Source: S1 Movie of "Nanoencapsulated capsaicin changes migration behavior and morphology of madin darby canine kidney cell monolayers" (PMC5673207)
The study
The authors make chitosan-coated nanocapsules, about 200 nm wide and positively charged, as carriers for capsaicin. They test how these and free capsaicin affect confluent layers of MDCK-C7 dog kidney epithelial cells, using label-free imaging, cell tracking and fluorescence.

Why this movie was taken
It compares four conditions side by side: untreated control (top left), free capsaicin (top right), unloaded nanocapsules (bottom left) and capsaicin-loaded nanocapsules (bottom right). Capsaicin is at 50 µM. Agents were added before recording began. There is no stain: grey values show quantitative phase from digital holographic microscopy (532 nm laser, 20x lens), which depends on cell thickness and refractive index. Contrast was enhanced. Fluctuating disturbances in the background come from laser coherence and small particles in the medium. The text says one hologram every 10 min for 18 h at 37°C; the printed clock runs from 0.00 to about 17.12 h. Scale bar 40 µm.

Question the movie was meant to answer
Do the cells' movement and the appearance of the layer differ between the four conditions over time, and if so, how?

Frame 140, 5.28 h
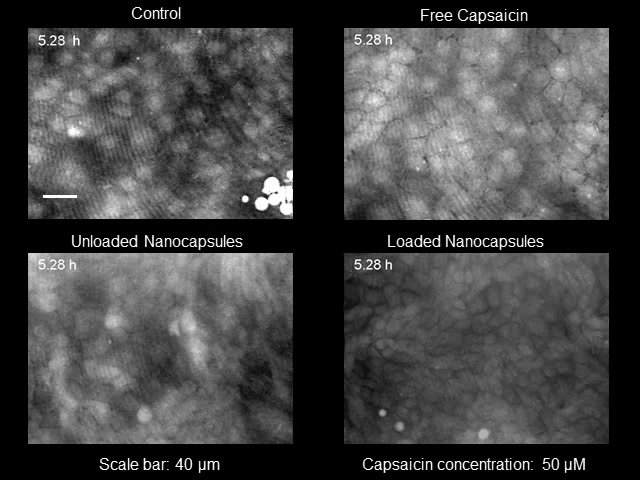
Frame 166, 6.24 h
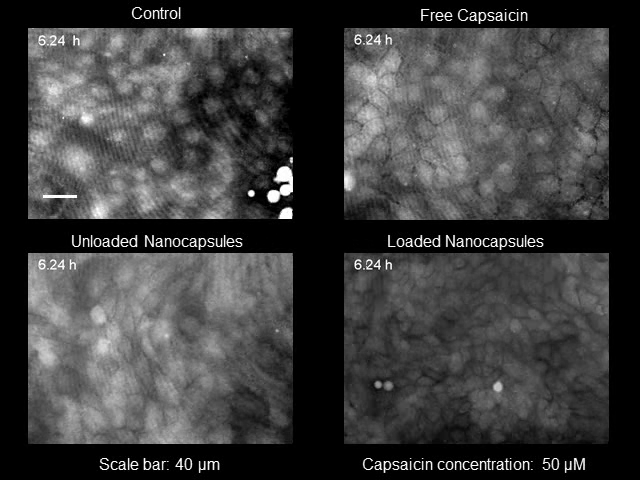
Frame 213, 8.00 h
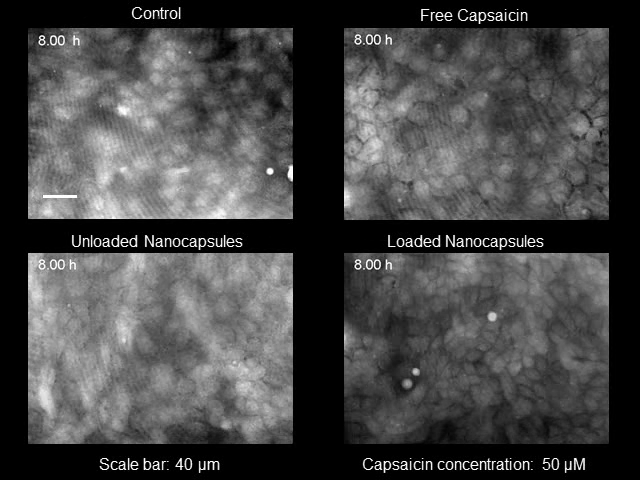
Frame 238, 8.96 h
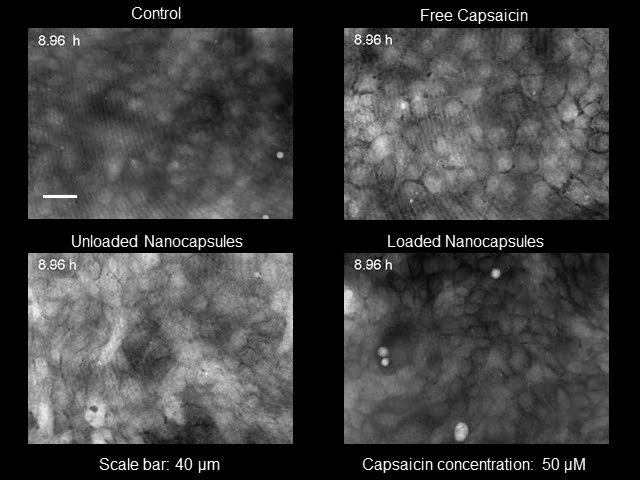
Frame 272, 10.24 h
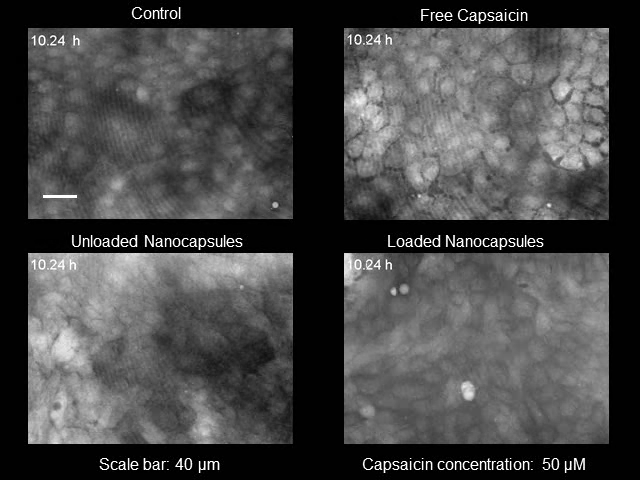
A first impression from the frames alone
The touching pair appears to revolve persistently, about one full turn in one sense, and may be a live rotating doublet. Seen: the line joining the bodies is roughly horizontal at 6.24-6.88 h, vertical by 7.84 h, and past vertical at 8.00 h. It is near horizontal at 8.32 h, steep again at 8.80-9.28 h and near horizontal at 9.76-10.24 h, while the bodies stay touching. Read as one continuous sense, this adds up to about one turn in four hours. The notes recorded only separate swivels. Stage drift cannot rotate a pair. Known: MDCK doublets and small cysts can rotate persistently, and confluent epithelia can form vortices. Inference: the bodies could be a living doublet rotating on the sheet, or passive tracers of a local vortex. Both differ from the notes' reading of detached cells simply carried along. The bodies look alike, so the 8.32 to 8.80 h step has a 180-degree identity ambiguity.

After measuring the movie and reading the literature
Two loose cells turn once around each other
One pair of small round bodies, probably shed cells, met on a drug-treated kidney cell layer and turned together through one clockwise circle in about four and a half hours, much more than the layer around them turned; what drove it was not tested.

What is missing comes first. Whether these bodies are alive, joined by adhesion, or pushed by fluid cannot be tested here, and a test that would have tied their turning to the shape of the layer came out negative. What follows concerns one pair.

In the layer treated with capsaicin-loaded nanocapsules, two round bodies enter separately, meet at about 6 h and stay at a fixed separation. The first reader could not tell them apart. One is smaller in all 33 images measured, so the small one can be followed: left of its partner, above, right, below, and left again. The pair turned 363 degrees clockwise in 4.5 h, with 23 of 28 steps in that sense. The turn is real. 'Persistent' is too strong: there is almost no turning in the first hour of contact, then 317 degrees in 2.6 h in bursts, with one 24-degree reversal.

The layer around the pair turns much less. Registration recovered imposed turns exactly. At one-degree steps the surrounding sheet turned 19 degrees within 24 pixels and 76 degrees within 16 pixels, against 322 for the pair. A tissue vortex may contribute close in, but does not account for the circle. Tissue directly under the bodies is hidden.

The pair slips over the sheet, median 2.1 pixels per image; a lone round body nearby slips 1.4. That fits loosely held, probably shed, cells. I favour passive turning by contact with the uneven, drifting layer, at about even odds. The pair lies at the edge of a dark basin, and in five images its axis follows the wall within 1-11 degrees. Over the whole contact period alignment is at chance, and the pair does not circle the basin. The link between axis and direction of travel is not significant. A drag estimate also shows that thermal motion of a free pair would give larger steps than those seen; only the shared sign argues for a drive, and the pair was chosen after the fact.

A second doublet swung and reversed, so one of two pairs turned fully. The other movie is too short. None of the five figures, the supplement text or the text I read reports the event. Rotating doublets on a dish are well known; what remains is one example on a moving cell layer. Live/dead and junction labels with faster imaging would be the deciding tests.

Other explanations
1. Thermal turning or slow medium currents on a barely attached pair, about 22%. For: free touching spheres of 4-6 um radius would turn 34-62 deg rms per interval; 21 deg is seen (textbook drag estimate). Against: 23/28 steps share a sign and the first six are only 4 deg rms. Post hoc choice weakens the sign argument.

2. Live doublet turning by its own motility and adhesion, about 15%. For: one sense, constant separation, sheet turns much less. Against: still for the first hour of contact, bursts, a 24-deg reversal, no visible spreading, centre translates instead of spinning in place. No viability test possible.

3. Passive tracer of a vortex in the sheet, about 10%. For: registration within 16 px gives 76 deg in the same sense, so the closest ring may supply up to about a quarter of the turn. Against: 19 deg within 24 px, against 322. Tissue directly under the masked bodies cannot be seen.

4. Identity swap, drift or display fault, under 3%. Size gives identity in every image, drift cannot rotate a pair, images are evenly spaced. Striped small body in a few frames (249, 261, 274).

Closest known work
Nearest: PMC8491951 (opened passages). MDA-MB-231 doublets on a dish 'almost invariably' rotate, one about 7 turns in 900 min with abrupt reversals, and can form by chance encounter. Same: two cells in contact turning for hours. Different: crawling, stretching cells on a substrate, many turns. What is left as new here is only one instance: a rounded pair, formed by meeting, lying on a moving epithelium and turning once.

PMC10259515 (opened passages): zebrafish hair-cell siblings rotate up to 180 deg in an epithelium with onset, turning and wobble. Different: embedded siblings.

PMC9943890 (opened passages): T84 colonies rotate; it cites rotating MDCK aggregates and islands. Different: whole colonies.

PMC7075903 (search abstract only): swirl-like motion in confluent sheets.

Searches for shed cells carried on a moving epithelium found no match in titles and abstracts.

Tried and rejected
Two-Gaussian fit gave no output; Laplacian peaks used. Optical flow reads only 52% of an imposed turn. First registration used 5-deg steps and could round small turns to zero; repeated at 1 deg, where the 16-px ring rose to 76 deg. Wall-tangent test over the whole contact failed, and orbit about the basin was only about 105 deg, so 'circles the basin' was dropped. Axis-heading link not significant. Control-panel cluster saturates and leaves view. Three fits of the large doublet (frames 306-314) caught another object and were ignored. The first draft gave the passive reading 65%; lowered to 50%.

